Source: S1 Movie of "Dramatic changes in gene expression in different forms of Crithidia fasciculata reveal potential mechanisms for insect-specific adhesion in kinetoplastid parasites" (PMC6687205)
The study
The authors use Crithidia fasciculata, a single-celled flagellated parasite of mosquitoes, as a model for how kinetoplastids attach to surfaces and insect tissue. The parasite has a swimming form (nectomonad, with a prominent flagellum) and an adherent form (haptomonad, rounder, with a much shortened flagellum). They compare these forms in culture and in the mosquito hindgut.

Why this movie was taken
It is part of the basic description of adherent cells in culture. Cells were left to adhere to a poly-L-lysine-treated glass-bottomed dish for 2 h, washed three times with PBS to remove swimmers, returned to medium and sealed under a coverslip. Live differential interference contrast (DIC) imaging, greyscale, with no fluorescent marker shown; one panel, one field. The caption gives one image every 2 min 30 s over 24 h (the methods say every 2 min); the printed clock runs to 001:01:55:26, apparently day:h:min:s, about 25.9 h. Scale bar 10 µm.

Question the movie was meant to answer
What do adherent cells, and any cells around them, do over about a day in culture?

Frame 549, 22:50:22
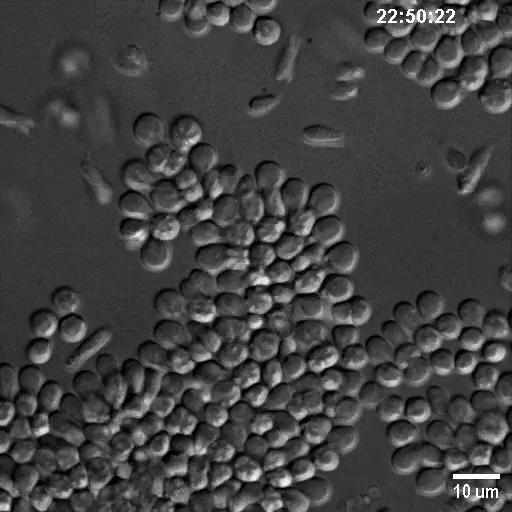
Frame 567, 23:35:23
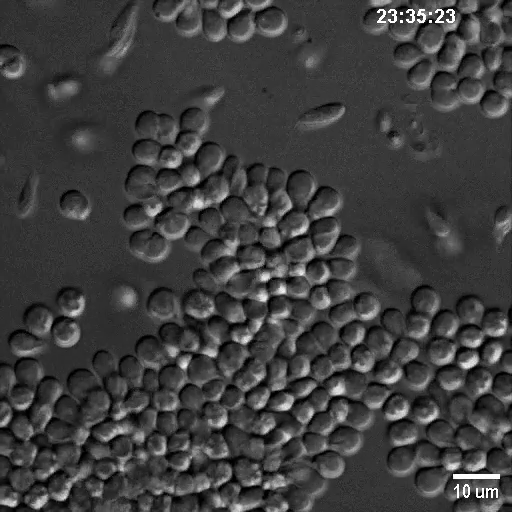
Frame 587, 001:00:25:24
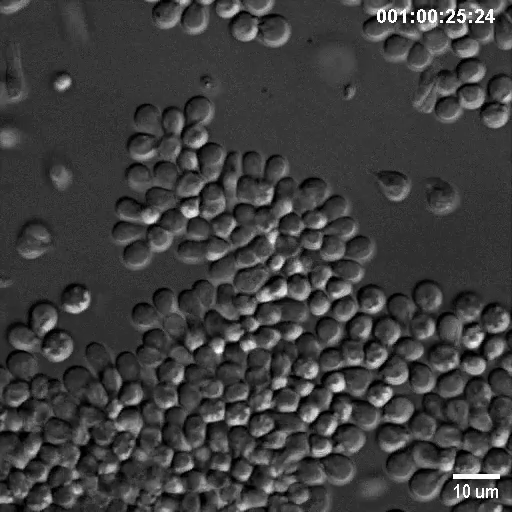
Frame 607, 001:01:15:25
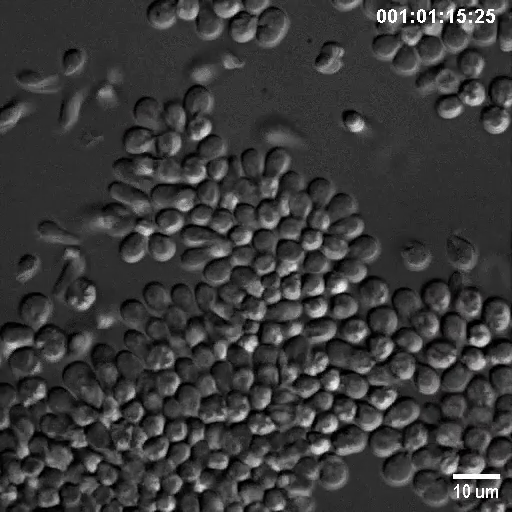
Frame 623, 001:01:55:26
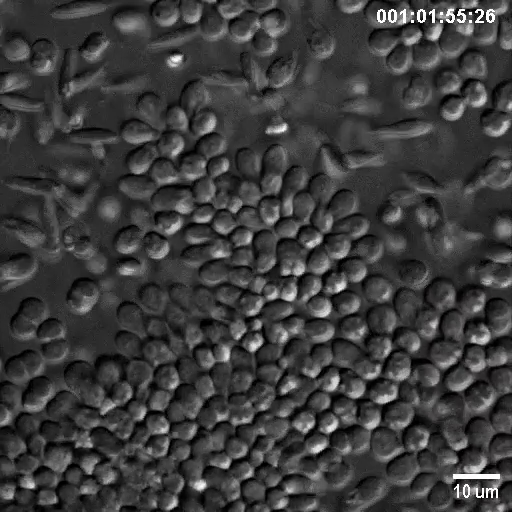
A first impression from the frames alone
Sudden surge of slender swimmers near the glass at the end, after a shorter earlier pulse. Few free cells lie in the field at 01:15, but slender cells crowd the open area at 01:55. The notes also record a temporary rise around 00:40 that subsided. A 3-4 h cycle and the few visible rim losses cannot supply this number locally within 30 min. Inference: cells have gathered from elsewhere, or a distant population has released together. Oxygen or nutrient depletion under the sealed coverslip, attraction to dense colonies, a passing swarm, or swimmers changing depth could each explain it. The pulse-like behaviour fits collective movement better than steady accumulation.

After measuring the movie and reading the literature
Swimming parasites near the glass rise in pulses
About a day after attached Crithidia cells were sealed in a dish, the free cells near the glass in one filmed field roughly doubled for half an hour, thinned out, then rose to nearly three times their earlier level, for a reason this movie cannot show.

What cannot be tested comes first: there is one experiment, one focal plane and one picture per 5 min as decoded, with no depth, tracks, flow or chemistry. The cause of this event is untested, and the final surge has no replicate.

What is seen is clear. Attached Crithidia grow into a sheet while swimmers gather in the medium. In S1 the free-cell occupancy of a fixed open area averaged 0.19, with a maximum of 0.33, over 103 decoded frames. In the pulse at 00:30-00:55, 5 of 6 frames exceed that maximum, peaking at 0.51. It falls to 0.22 at 01:00; 1 of 6 trough frames is marginally above the maximum. From 01:30 to the end 6 of 6 exceed it, ending at 0.75. All three open regions take part. The cells include round, pear-shaped and blurred ones, not slender swimmers alone.

S2, another field of the experiment, is also high in the first-pulse window: 0.31 against 0.15. In 26 of 27 analysis settings none of 97 earlier windows equals it. This is weak support: few cells, little open area, a high value before the pulse, and no clear fall afterwards. Slow changes in the fields correlate (0.48-0.80 in three stretches), but 30-min changes do not (r = 0.10, p = 0.26).

The best reading is a growing swimmer population whose density near the glass shifts by redistribution. Growth from earlier frames extrapolates to 0.36 at the end, against 0.47 observed, so the surge is partly expected. Growth cannot give the fall between the rises. The reader is right that local births in 30 min are too few, but an open field does not need them. Attached area rises rather than falls, so mass release within this field is unlikely; release elsewhere is open. Sheet sharpness drops 2-5% in the rises, so a slight focus change or light scattered by cells overhead is present, though sharp and blurred cells increase together. Taxis, flow and a local group also remain possible.

The source already states that swimmers accumulate by division from rosettes and in the medium; Fig 3A stops at 20 h, before these events. Opened papers on T. brucei describe collective movement or pH taxis on agarose, not this. What is left as new is the pulse timing in one field: a modest lead that a wide-field z-stack could settle.

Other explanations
All untested directly; odds are judgement.

1. Directed taxis or a physiological switch (oxygen, nutrient, pH), about 15%. For: late, sealed, dense culture; related species respond to chemical gradients. Against: no gradient measured; first pulse subsides.

2. Bulk flow, leak or mechanical disturbance, about 12%. For: could act on both fields. Against: attached cells and stage do not jump. Five-minute sampling cannot exclude flow.

3. Coordinated release elsewhere in the dish, about 10%. For: the paper describes daughters detaching in pairs, and rosettes in S3 elongate over the same hours. Against locally: attached-cell area rises from 130,826 px (frames 589-599) to 132,688 and 133,648 px (601-611, 613-623), so there is no net loss in this field. Release elsewhere is untested, and cannot explain the fall.

4. A local passing group, about 8%. For: S2 is only weakly supportive and shows no clear fall. Against: all three S1 regions rise and cell orientations look mixed (by eye).

5. Small focus change, about 5%. For: sheet sharpness falls 2-5% in the rises. Against: long-run focus index is unrelated to occupancy (S1 r = 0.05), late index r = 0.21, and sharp and blurred objects rise together (17 of 28 sharp at 595; 8 of 12 at 601). Cells sinking from far above belong to the best explanation and are not excluded.

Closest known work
Nearest opened: PMC6687205 (source). Same movie; already reports swimmer accumulation and its likely sources. What is left as new is only the timing: a rise, fall and second rise over about 80 min in one field.

PMC11520290 (opened at matching passages): same species and attachment assay; rosettes give swimmers, some of which re-attach. No pulse in the passages returned.

PMC7987620 (opened at matching passages): T. brucei collective motility in thin fluid layers on agarose; says procyclic culture forms at high density in ordinary culture do not give rise to swarms. Differs in species and geometry.

PMC8807625 (opened at matching passages): pH taxis in T. brucei on plates; cites Leishmania chemotaxis in liquid. A possible mechanism only.

Seen in search results but not opened: PMC2813273, PMC8238501, PMC10063821.

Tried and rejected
Automated counts as the main measure: merge crowded cells (19 at frame 623). A strict S2 count mask kept only 3,683 px and gave almost no cells at the end. The fixed S2 mask is overgrown by attached cells, so its late values (up to 0.66) were discarded for a moving mask. Raw S1-S2 count correlation about 0.1; 30-min block correlation 0.10, p = 0.26: the link is not seen at short scale. Shrinking open area: a fixed mask still shows the rises. Mass local detachment: attached area rises. My first draft called focus stable; the a check test shows a 2-5% loss of sheet sharpness in the rises, now reported.

